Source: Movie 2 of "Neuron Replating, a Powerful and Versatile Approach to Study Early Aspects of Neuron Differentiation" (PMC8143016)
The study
The authors isolate hippocampal neurons from embryonic day 18.5 mice, introduce plasmids by electroporation before first seeding, and after 2 days in vitro detach the neurons with enzyme and plate them again. They then compare replated with non-replated neurons.

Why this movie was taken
It is part of the tests of actin turnover in growth cones, the actin-rich tips of neurites. It shows one growth cone of a replated neuron, 1 day after replating (DAR1); a companion movie shows a non-replated neuron at 1 day in vitro. The neuron expresses GFP-actin (shown in grey; brighter means more fluorescent actin). GFP is photobleached with light during the recording. Live imaging was on a Leica SP5 II confocal at 35°C, with five images planned before bleaching and 65 in total over about 5 min. Single panel. The printed clock runs from -10 s to 273 s, although the caption says 3 min; zero is presumably the bleach, but this is not stated. Scale bar 2 µm.

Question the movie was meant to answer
How does the GFP-actin signal in the growth cone behave after bleaching, where and over what time?

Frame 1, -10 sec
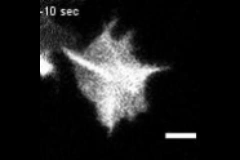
The growth cone at this neurite tip is a steering, pulling machine built on actin, which cycles between soluble monomers and filaments. In growth cones generally, filaments gain subunits at barbed ends along the leading edge, myosin II and membrane tension drive them rearward, and cofilin helps take them apart, so that monomers return to the edge. Parallel bundles form filopodia, and branched networks fill the veils between them.

Before bleaching, this replated neuron's growth cone is well spread, about 6-7 µm across, and carries both kinds of array. Tapered, actin-rich spikes project in several directions, one as a thick bundle running from the margin into the interior, while dimmer veils span the gaps. GFP-actin is most concentrated where the bundles converge in the middle; more filaments, a thicker cell body of the cone or pooled monomer could each contribute, since the label marks both forms and the brightest parts look close to saturated. The neurite shaft is not clearly identifiable.

Bleaching will darken GFP without, ideally, disturbing the actin itself. Unbleached monomer can diffuse in within seconds, but filaments regain signal only as they turn over, so the place and pace of recovery will probe whether replating leaves assembly intact.

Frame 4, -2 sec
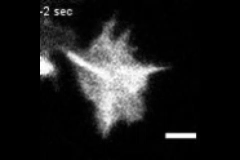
The replated growth cone is already remodelling its edge before any bleach, and over these 8 seconds the changes are local, so its overall size hardly alters. The veil beside the downward-pointing spike fills its scalloped margin into a straighter front, probably as barbed ends there add subunits faster than flow carries the network back. Most other margins, including the veil below the thick bundle, stay within about 0.1 µm. The bright end of that bundle recedes by up to 0.3 µm, leaving a fainter tip; rearward flow, tip disassembly or a slight tilt out of focus could each explain this.

The downward-pointing spike lengthens by about 0.25 µm while its tip swings sideways by about 0.4 µm, more than its base does, so the bundle is growing as it pivots or bends.

GFP-actin stays bright throughout, giving the pre-bleach baseline. Because parts of the edge move within seconds, later signal changes at the margin may reflect shape as well as exchange.

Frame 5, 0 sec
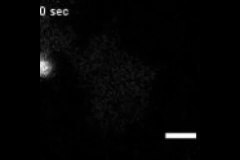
The growth cone's GFP-actin has been bleached, which confirms that clock zero marks the bleach. Bundles, spikes and veils all fall together to about 5% of their pre-bleach brightness within 2 s. Real disassembly would be unlikely to remove stable bundles and veils at once and would leave bright monomer behind, so the actin is probably still there but no longer fluorescent. The bleach also reaches past the cone: the bright neighbouring structure loses about 40% of its signal and half its bright area, and the faint sheet beside it loses more than half. Both keep far more fluorescence than the cone, so they lie at the fringe of the bleach, although rapid exchange of actin with the cone could add to their loss.

A faint haze remains across the cone's body, almost without the bundle pattern. Evenly incomplete bleaching should leave the bundles brightest, so some of this is probably diffusible unbleached monomer, although noise could hide weak bundles.

Because the whole cone was bleached, its local monomer is dark too. Recovery will need bright GFP-actin arriving from outside the cone, mixed with recycled dark subunits. Edge movement cannot be followed for now.

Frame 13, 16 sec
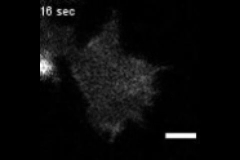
Bright actin is returning to the growth cone, first as a general haze and then in new filaments at the edge. Within 6 s the haze rises from about 5% to 12% of the pre-bleach signal, at nearly the same fraction at every depth, and redraws the outline and larger spikes, so the bleached structure is still standing. This early, even rise is probably unbleached monomer diffusing in. GFP recovering from a reversible dark state could add to it, but that alone should bring back the old bundle pattern, which stays absent; the old bundle's site is even slightly dimmer than its flanks by 16 s.

From about 6-10 s, local patches rise above the haze: at the downward-pointing spike, along the margin opposite the bright neighbour, and at one veil edge that sharpens into a rim by 16 s. A thin filopodium also reappears. By 16 s the outer 0.7 µm has regained about 25-30% of its earlier brightness, on the neighbour's side as much as on the far side, against about 17-20% deeper in. This is expected if barbed ends at the leading edge take up bright subunits first while older filaments stay dark. The bright neighbour also begins to refill. Recovery is still far from complete.

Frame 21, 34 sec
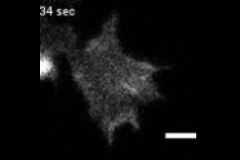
The growth cone is now rebuilding recognisable actin arrays from fluorescent subunits, while its edge keeps moving. The middle rises from about 19% to 30% of its pre-bleach brightness over these 18 s, at about the same pace as from 6 to 16 s. The first, quick entry of monomer was therefore already over, and this steady climb fits incorporation into filaments. Two spikes and the concave veil edge between them become a continuous bright rim from about 28 s, which fits barbed-end assembly there. The thin filopodium gains a brighter root reaching into the cone. The margin facing the bright neighbour also brightens from about 20 s, so edge assembly is not confined to the far side.

Deeper in, a patch already raised at 16-18 s condenses into a streak about 1 µm long by 34 s. New filaments carried in by rearward flow could feed it, but it sharpens roughly in place, so local assembly or bundling is equally possible. The rest of the middle still lags.

The veil beside the second spike draws back, leaving that spike sharply exposed, while the neighbouring lobe pushes out a small point. Assembly and retraction therefore continue side by side after the bleach, arguing against gross photodamage.

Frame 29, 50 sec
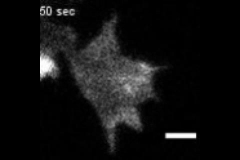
The growth cone is now building a fluorescent network behind its active edges while continuing to change shape. The narrow second spike widens from about 40 s into a blunt lobe roughly twice as broad, with signal throughout rather than only at its rim. Branched assembly beside the spike's bundle probably fills it out, with labelled filaments then accumulating behind the margin. The downward-pointing spike lengthens by about 0.5 µm, so net barbed-end growth probably outpaces retraction there, although membrane sliding outward could contribute.

The inner streak does not persist as a bundle: it becomes a compact patch within a broader bright zone reaching from the filopodium's root. The patch ends up about 0.3 µm further inward, compatible with rearward flow but too small and changeable to measure it.

The lobe below the filopodium and the opposite lower margin draw in slightly. The middle keeps climbing at an undiminished pace, to about 40% of its pre-bleach brightness, but remains behind the margin, which has regained more than half, as expected if older, bleached filaments turn over gradually.

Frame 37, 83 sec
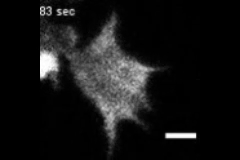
The growth cone's interior is now catching up with its edge. The signal pauses between about 54 and 63 s, then rises across the whole cone, so that the middle passes half its pre-bleach brightness by about 80 s; the compact inner patch fades into a broader bright zone and contrast between margin and middle falls. Old bleached filaments are probably disassembling while fluorescent subunits enter replacements, with rearward flow perhaps helping. A small shift in focus or thickening as the veils withdraw could add brightness. The pre-bleach bundles have not returned.

The blunt lobe proves short-lived: from about 54-58 s its veil withdraws, leaving a thin spike that reaches slightly further than the lobe did. The veil below the filopodium also recedes about 0.4 µm, and a fine spike stands out from its corner. Veils thus withdraw, probably as flow or disassembly outpaces assembly, while the spikes within them remain. The downward-pointing spike meanwhile lengthens by at least 0.5 µm, leaving view from about 63 s, and gains signal at its base, consistent with continued barbed-end growth.

The bright neighbour has refilled too, becoming brighter and about half again as large as before the bleach.

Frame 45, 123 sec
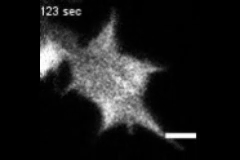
The growth cone is now redistributing its protrusions: one bundle collapses while its neighbour grows out. The downward-pointing spike withdraws by at least 1.6 µm, fastest within the first 5-10 s. Its base shortens, broadens and brightens, and the bright patch there moves slightly inward, perhaps because filaments are drawn in and compacted as new subunits also enter.

Beside it, a veil fills the gap between two fine spikes by 88 s, advances as a blunt lobe by 98 s, then narrows into a tapered spike. A thin filopodium leads it by 118 s, reaching roughly 2.3-2.5 µm beyond the former tip. This sequence suggests branched assembly followed by bundling, with post-bleach fluorescent subunits supplying much of the growth.

A fine spike also emerges on the margin facing the bright neighbour. The interior brightens further, to about 70% of its pre-bleach level, and carries patchy streaks behind the filopodium, probably new filaments; some drift inward, as rearward flow would carry them. The bright neighbour expands until it meets the cone, but whether it supplies actin is unclear.

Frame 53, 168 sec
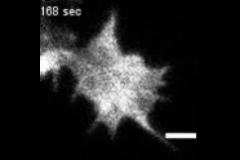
The growth cone builds a new veil on its advancing side while its interior continues to refill. Between the short filopodium and the long lower one, the concave margin pushes out about 1 µm, mostly between 128 and 143 s. By 163 s the veil has surrounded the short filopodium's base, and its edge breaks into small spikes, as expected if branched assembly precedes bundling. It is dimmer than the interior, probably because it is thin. From about 153 s a smooth, bright lobe bulges about 0.3 µm from the upper margin.

The interior now outshines most of the edge, so the cone is returning to its centre-bright pattern, yet the middle has regained only about 85% of its pre-bleach signal while much of the edge has fully recovered. The bright patch left at the base of the collapsed spike moves about 0.7 µm toward the centre. Replacement of bleached filaments fits the refilling, and rearward flow or retraction of the whole arm fits the movement.

The collapsed spike briefly sends out a thin filopodium. A small spike beside it thickens and drifts sideways about 1 µm, while veil withdrawal bares more of the long filopodium's shaft.

The bright neighbour's link to the cone strengthens, so it could be the parent neurite supplying unbleached actin, but overlap remains possible.

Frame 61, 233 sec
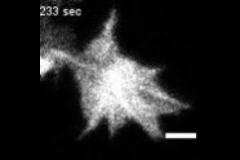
The growth cone has restored a centre-bright organisation, with arms radiating outward, and now carries more GFP-actin signal than before the bleach. The central signal builds steadily and nears saturation by 233 s, slightly above its pre-bleach level, while the whole cone reaches about 125% of it over a larger area. Replacement of bleached filaments by fluorescent ones probably supplies most of the refilling, but it cannot by itself exceed the starting level. Net import of actin, inward flow or thickening must add to it, and a smooth, bright lobe on the upper margin does flatten after 203 s as the middle brightens.

At the edge, veils now advance along existing bundles. The short filopodium lengthens by over 1 µm, and mostly between 203 and 223 s a veil fills the gap beside it. That veil also engulfs the long filopodium, whose tip recedes a little over 1 µm, leaving a blunt lobe. On the lower margin a veil broadens by 183 s, then tapers into a longer spike by 203 s, repeating the earlier sequence from veil to bundle.

A narrow strand now runs from the bright neighbour's edge into the cone, near the course of the former thick bundle. It could be a neurite connection or a bundle of the cone's own lying across the neighbour; it shows no transport.

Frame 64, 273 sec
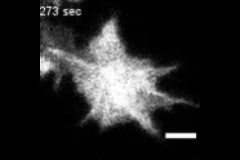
The growth cone now keeps its recovered actin while its edge continues to turn over. The centre stays near saturation and its bright zone spreads into neighbouring arms, taking the whole cone to about 130% of its pre-bleach signal, so most bleached filaments have probably been replaced, although saturation and growth of the cone hide the exact extent.

The formerly short filopodium grows about 0.5 µm by 253 s and leaves view. The veil beside it then withdraws, exposing its thin shaft, and the blunt lobe tapers along a bundle running toward the centre. After 253 s another spike, nearer the upper margin, lengthens about 1 µm. Meanwhile the uppermost spike shortens by about 0.5 µm and broadens, while two lower spikes draw back as a veil fills between their bases. Assembly, retraction and bundling thus remain local.

The strand beside the neighbour straightens and brightens, and its outer end now lies clear of the neighbour's bright core. It looks more like a bundle of the cone's own, re-formed near the old thick one, than a supply line, while the neighbour dims.

Overall, this replated cone regains a diffuse signal in seconds, labelled edge structures in tens of seconds, and a bright interior over minutes, consistent with active actin turnover; comparison with the non-replated cone must decide whether it is normal.

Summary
A growth cone extends and steers by cycling actin between monomers and filaments. Assembly pushes veils and spikes outward, while flow, tension and disassembly draw them back. Before bleaching (-10 to -2 s), this replated neuron's cone has an actin-rich centre, veils and bundled spikes, and parts of its edge already move. At 0 s the bleach cuts the cone to about 5% of its signal and also dims the structures beside it. A diffuse haze returns by about 6 s, probably unbleached monomer. From about 6 to 34 s, patches and rims brighten along the margin on both sides, probably where filaments assemble. The interior passes half its earlier brightness near 80 s; by 168 s it outshines most of the edge, and by 233 s the centre nears saturation. Throughout, protrusions turn over locally: one spike lengthens until about 63 s or later, then collapses by 123 s, while its neighbour becomes a long filopodium. By 273 s the cone is again bright in the centre with radiating arms, but larger, in a new arrangement, and with about 130% of its starting signal.

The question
The movie answers much of this. Recovery begins with an even rise to about 12% of the pre-bleach signal within 6 s. The margin then leads: by 50 s its outer 0.7 µm has regained about 54%, against about 34-44% deeper in. The middle reaches half at about 75-80 s, about 70% at 123 s, 85% at 168 s and its full level after 203 s. This fits monomer entry followed by filament turnover. These are times on the displayed brightness scale, not rate constants: the cone changes shape, the centre is close to saturation, thickness or focus could contribute, and the final overshoot means that recovery cannot be read as a mobile fraction. Labelled patches drift inward at roughly 0.5-1.5 µm/min in several places, which fits rearward flow but includes retracting edges; published flow in hippocampal growth cones is 2.3-4.5 µm/min (PMC6080949). The companion non-replated cone also recovers edge first, with brighter arcs behind its margin, and fills its centre later. One cone of each kind cannot show whether replating leaves turnover normal.

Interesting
First, as a fraction of its earlier brightness, the margin recovers early on all sides, including the side facing the bright neighbour; the far side is merely brighter (34-50 s), as it was before the bleach. Local assembly all round the edge, rather than distance from a supply, would explain this. I am fairly sure of the pattern, although edge movement inflates such fractions. A membrane marker and half-cone bleaching would test it.

Second, veils repeatedly narrow into spikes (88-118 s and 183-203 s), suggesting that branched networks feed bundles. The shape change is clear, the mechanism a guess. Arp2/3 or formin inhibition, with fascin imaging, would test it.

Third, a bright strand lies at 273 s near where the thick bundle lay before bleaching, its outer end clear of the neighbour's bright core. It could be a bundle rebuilt at a persistent site, perhaps guided by an adhesion or microtubules, or a strand from the neighbour. I favour the first with low to moderate confidence, because the two do not align exactly. Imaging adhesion and microtubule markers through the bleach would distinguish these.

